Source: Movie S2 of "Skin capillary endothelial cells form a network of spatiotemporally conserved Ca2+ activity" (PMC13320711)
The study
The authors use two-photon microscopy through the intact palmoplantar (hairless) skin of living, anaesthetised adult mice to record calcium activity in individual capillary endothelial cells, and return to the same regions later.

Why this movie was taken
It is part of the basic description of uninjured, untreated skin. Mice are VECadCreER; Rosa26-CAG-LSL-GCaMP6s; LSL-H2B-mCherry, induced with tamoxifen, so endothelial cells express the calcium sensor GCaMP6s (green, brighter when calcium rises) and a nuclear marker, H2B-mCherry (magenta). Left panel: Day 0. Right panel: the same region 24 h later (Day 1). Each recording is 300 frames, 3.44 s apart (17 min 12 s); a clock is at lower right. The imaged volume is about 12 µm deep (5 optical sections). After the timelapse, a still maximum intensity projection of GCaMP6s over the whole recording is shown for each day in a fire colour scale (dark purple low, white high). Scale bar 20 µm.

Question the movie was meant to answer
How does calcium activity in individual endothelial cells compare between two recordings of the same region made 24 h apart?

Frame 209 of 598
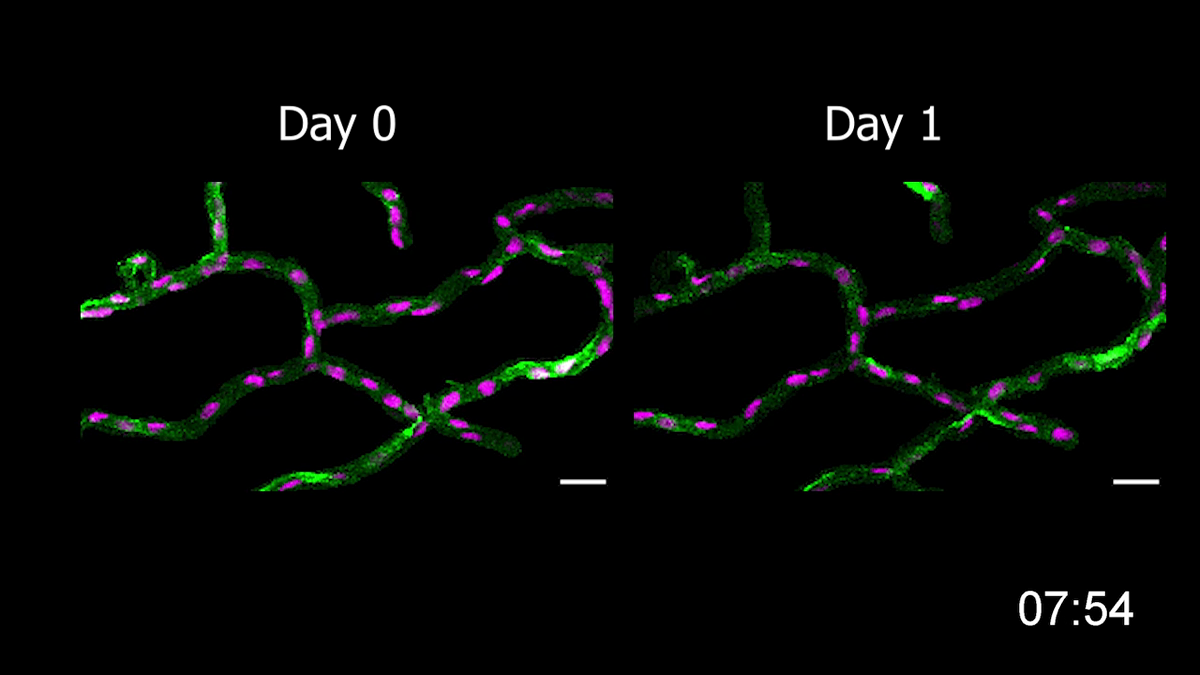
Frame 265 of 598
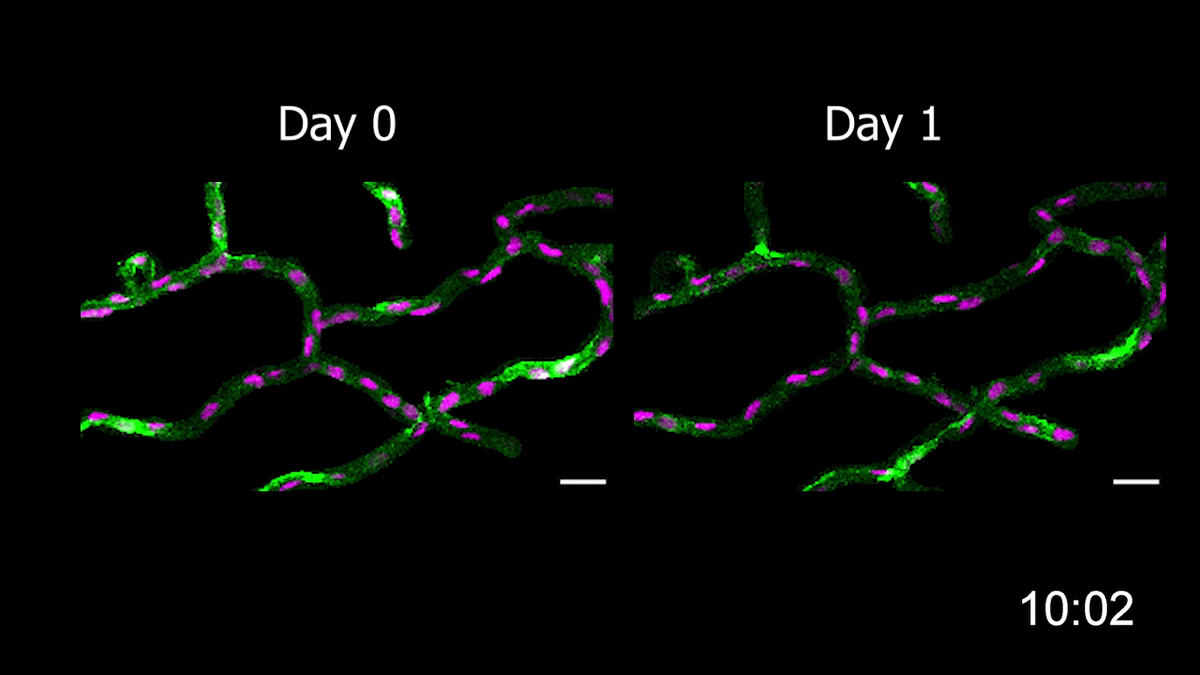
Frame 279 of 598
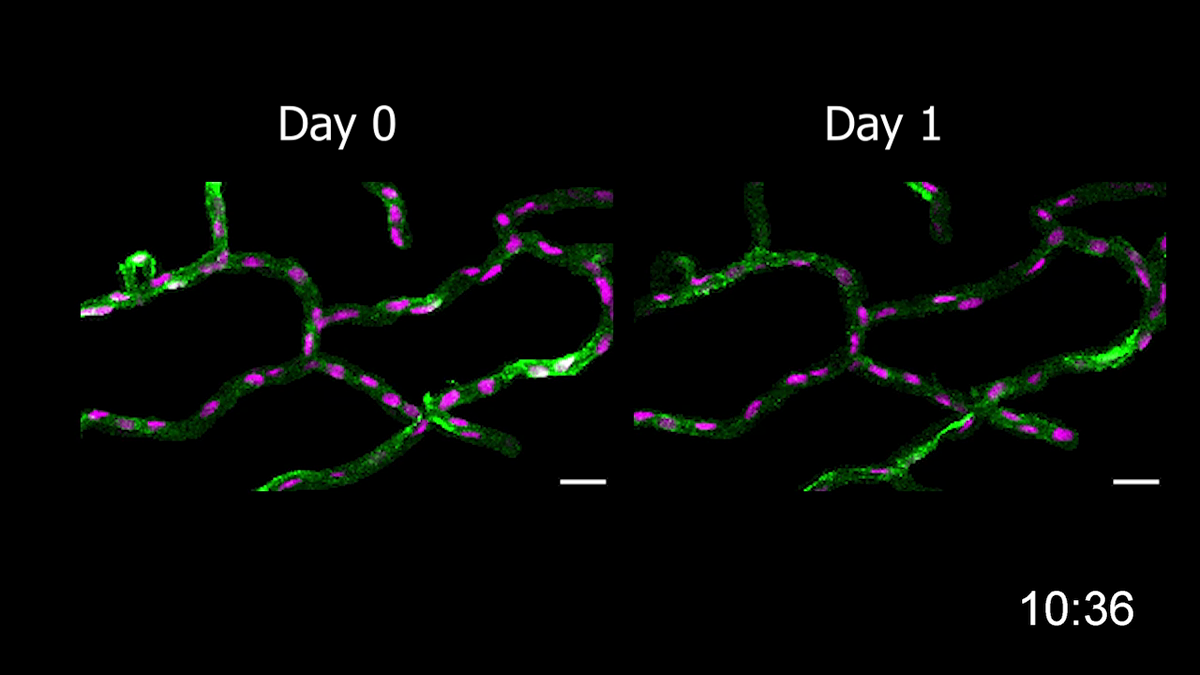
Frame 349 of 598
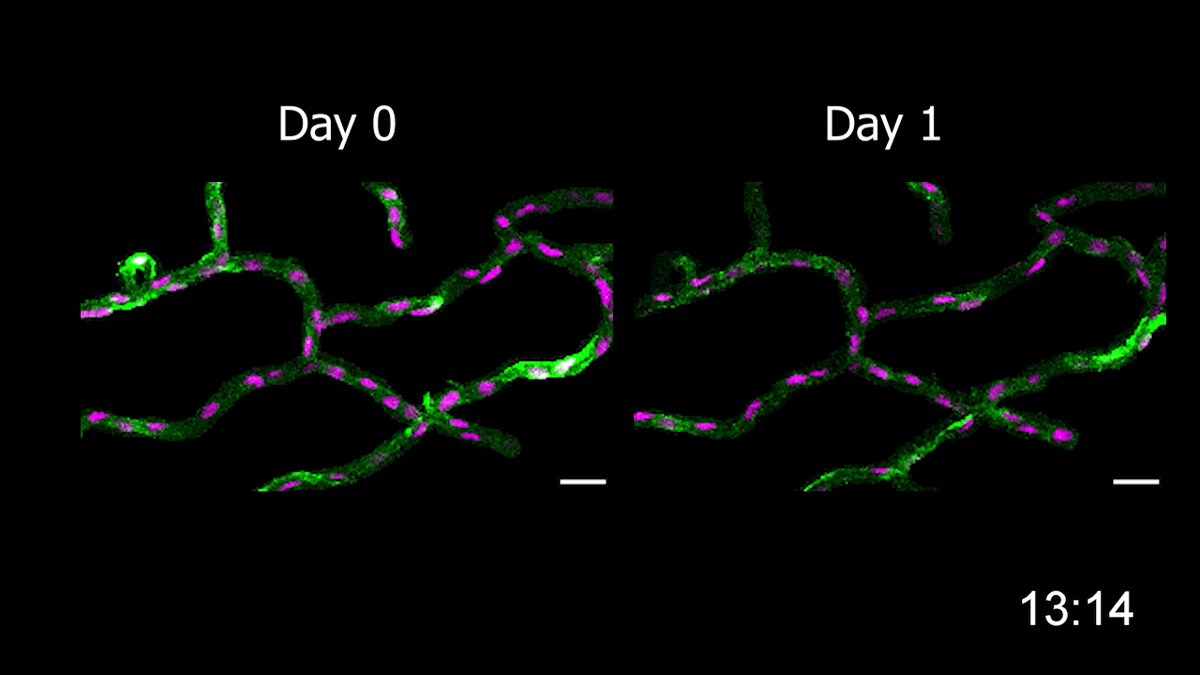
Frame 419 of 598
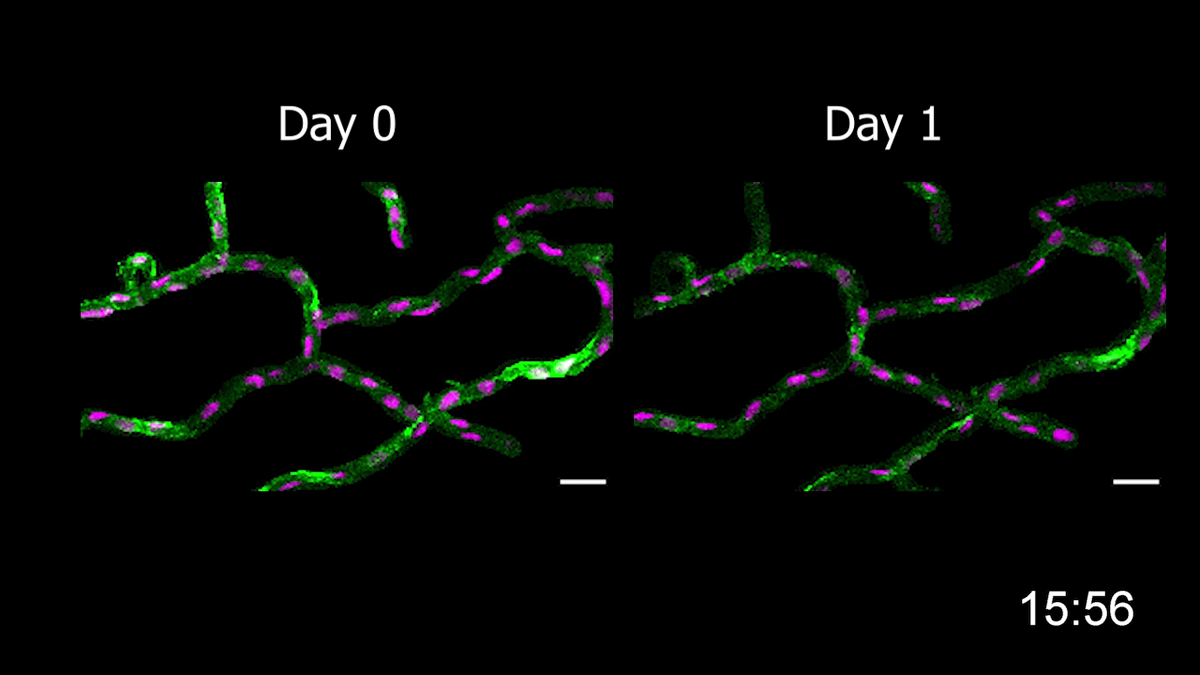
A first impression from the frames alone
A small endothelial process switches calcium on and holds it for about four minutes, then drops abruptly. Seen: the process steps up by 10:12, stays high through 13:14 and 13:49 and returns to its earlier level at about 14:10, while the adjoining wall fires its own brief events. Small projections at the crossing also remain visible in the projection. The plateau is far longer than most events here. Established: calcium in tip cells and endothelial protrusions is associated with sprouting and filopodia in developing vessels, and sustained calcium needs continued release or entry. Inference: this could be a compartment with local calcium entry, a sprout-like or regressing protrusion in quiescent adult skin, or a contact with another cell. A process moving into the imaged depth could also give a step up and down.

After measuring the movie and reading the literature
Small capillary stub holds calcium high for minutes
In one recording of normal mouse skin, the calcium signal in a stub about 8 µm long at a capillary junction switched on, stayed high for about four and a half minutes and switched off within about 10 seconds, with little change in the vessel wall 3-5 µm away.

Two tests this claim needs could not be run: the movie has neither single optical sections nor a calcium-insensitive fill of the stub. The signal is therefore well described, but its cellular origin is open.

Skin capillaries in resting mice flicker with calcium, each endothelial cell usually for seconds. At one junction a stub about 4 by 8 µm behaves differently. On Day 0 its signal rises in two steps, near frames 257 and 267, to 2.75 times baseline at its peak, and falls within about 10 s at frames 371-375. The episode lasts 272 s. It begins about 30 s earlier than the first reader wrote and is not a first event: the stub had fired for 31 s and 10 s before. This is one plateau in one stub; on Day 1 the stub is silent.

The step is about 95 grey levels inside the stub and about 2 at 3-5 µm, within or barely above chance. Locality is not perfect. The stub's base brightens (97 to 127), tissue 7-10 µm away shows a small matched step (4.0 against 1.8 for controls), one of the two earlier events came with a wall rise, and two distant segments are on more often during the plateau.

Field drift does not explain it: nuclei, registration and the stub's outline show no matching step. Red rises slightly, but by the same fraction of green as in 110 nucleus-free patches. Movement of the stub alone remains possible. So does a cell lying mostly out of view, which I rate above a true subcellular compartment. Cause and mechanism are untested. Sprouting or regression has no support here: the stub neither grew nor shrank.

Among 913 active Day 0 blocks the longest event has a median of 34 s, and the stub is the only compact cluster above 150 s, though scattered blocks elsewhere reach 248 s. None of five other movies showed a second stub plateau; stubs were not counted there.

The paper shows the stub in Fig 1F without comment and scores nuclei. Its Fig S1E ends near 135 s for 6,936 events, about half this plateau, though thresholds differ. It says events of 2-17 min were not detected in controls, while giving 0.324% of active cells.

The nearest paper opened reports brief local events near endothelial projections in rat arteries. What is left as new is one minutes-long plateau in an adult capillary stub. Original sections and a membrane marker would decide.

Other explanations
(1) Visible end of an EC mostly out of view, about 40% (inside the 65%). For: only 5 sections; no nucleus in the stub; long events exist in control ECs (Fig S2A iii) and S6 control segments reach about 140 s. Against: no continuation is visible, but the mask and projection could hide it.
(2) Movement of the stub alone into the imaged depth, about 12%. For: projected data, stepwise change, no fill marker. Against: field-wide shift is excluded by nuclei and registration, and outline and tip are constant.
(3) Attached non-EC of the VE-cadherin lineage (blood or immune), about 13%. For: compact and independent. Against: no movement in 17 min, a stub at the same crossing at 24 h, red signal no more than carry-over. A pericyte should not carry the sensor (established knowledge).
(4) Display artefact, about 3%. Repeated frames were removed; saturation clips but does not make a step.
(5) Unknown, about 7%.

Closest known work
Nearest opened: PMC6791503 (by keyword). Spontaneous local IP3-mediated Ca2+ events near myoendothelial projections of rat mesenteric artery. Same: endothelial calcium organised around a projection. Differs: artery, ex vivo, 20 Hz imaging of puffs and local waves. Left as new: one minutes-long plateau in a capillary stub in vivo, if it is a projection.
PMC13320711 (source, opened): long events in ECs, mainly after Cx43 loss, scored at nuclei.
PMC12393453 (its preprint, opened by keyword): same numbers, no protrusion passage returned.
PMC4720519 (opened by keyword): zebrafish budding tip cells; repeated spikes through the whole cytoplasm, ECs losing the response retract. Differs: developmental, whole-cell, oscillatory.
Search results only, not opened: PMC6374405, PMC11213468, PMC7721441, PMC13364158. Eight of ten searches were used; none returned a minutes-long plateau confined to an adult capillary protrusion.

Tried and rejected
Field-wide focus or XY drift. Moving outline. Red channel rising independently of green: no, slope equals 110 control patches. Fast coupling to a neighbour: correlation maps show little outside the stub, but slow co-occurrence with the loop and the vessel at (431,303) is not excluded. Long events common across the field. A high block in S4 control, lower left, is a dim slow rise. The first Day 1 stub ROI was misplaced and redone in a check. Checks failed and were repeated. Tip-before-base recruitment is suggestive only. The earlier statement that the wall was wholly unchanged is withdrawn after a check.

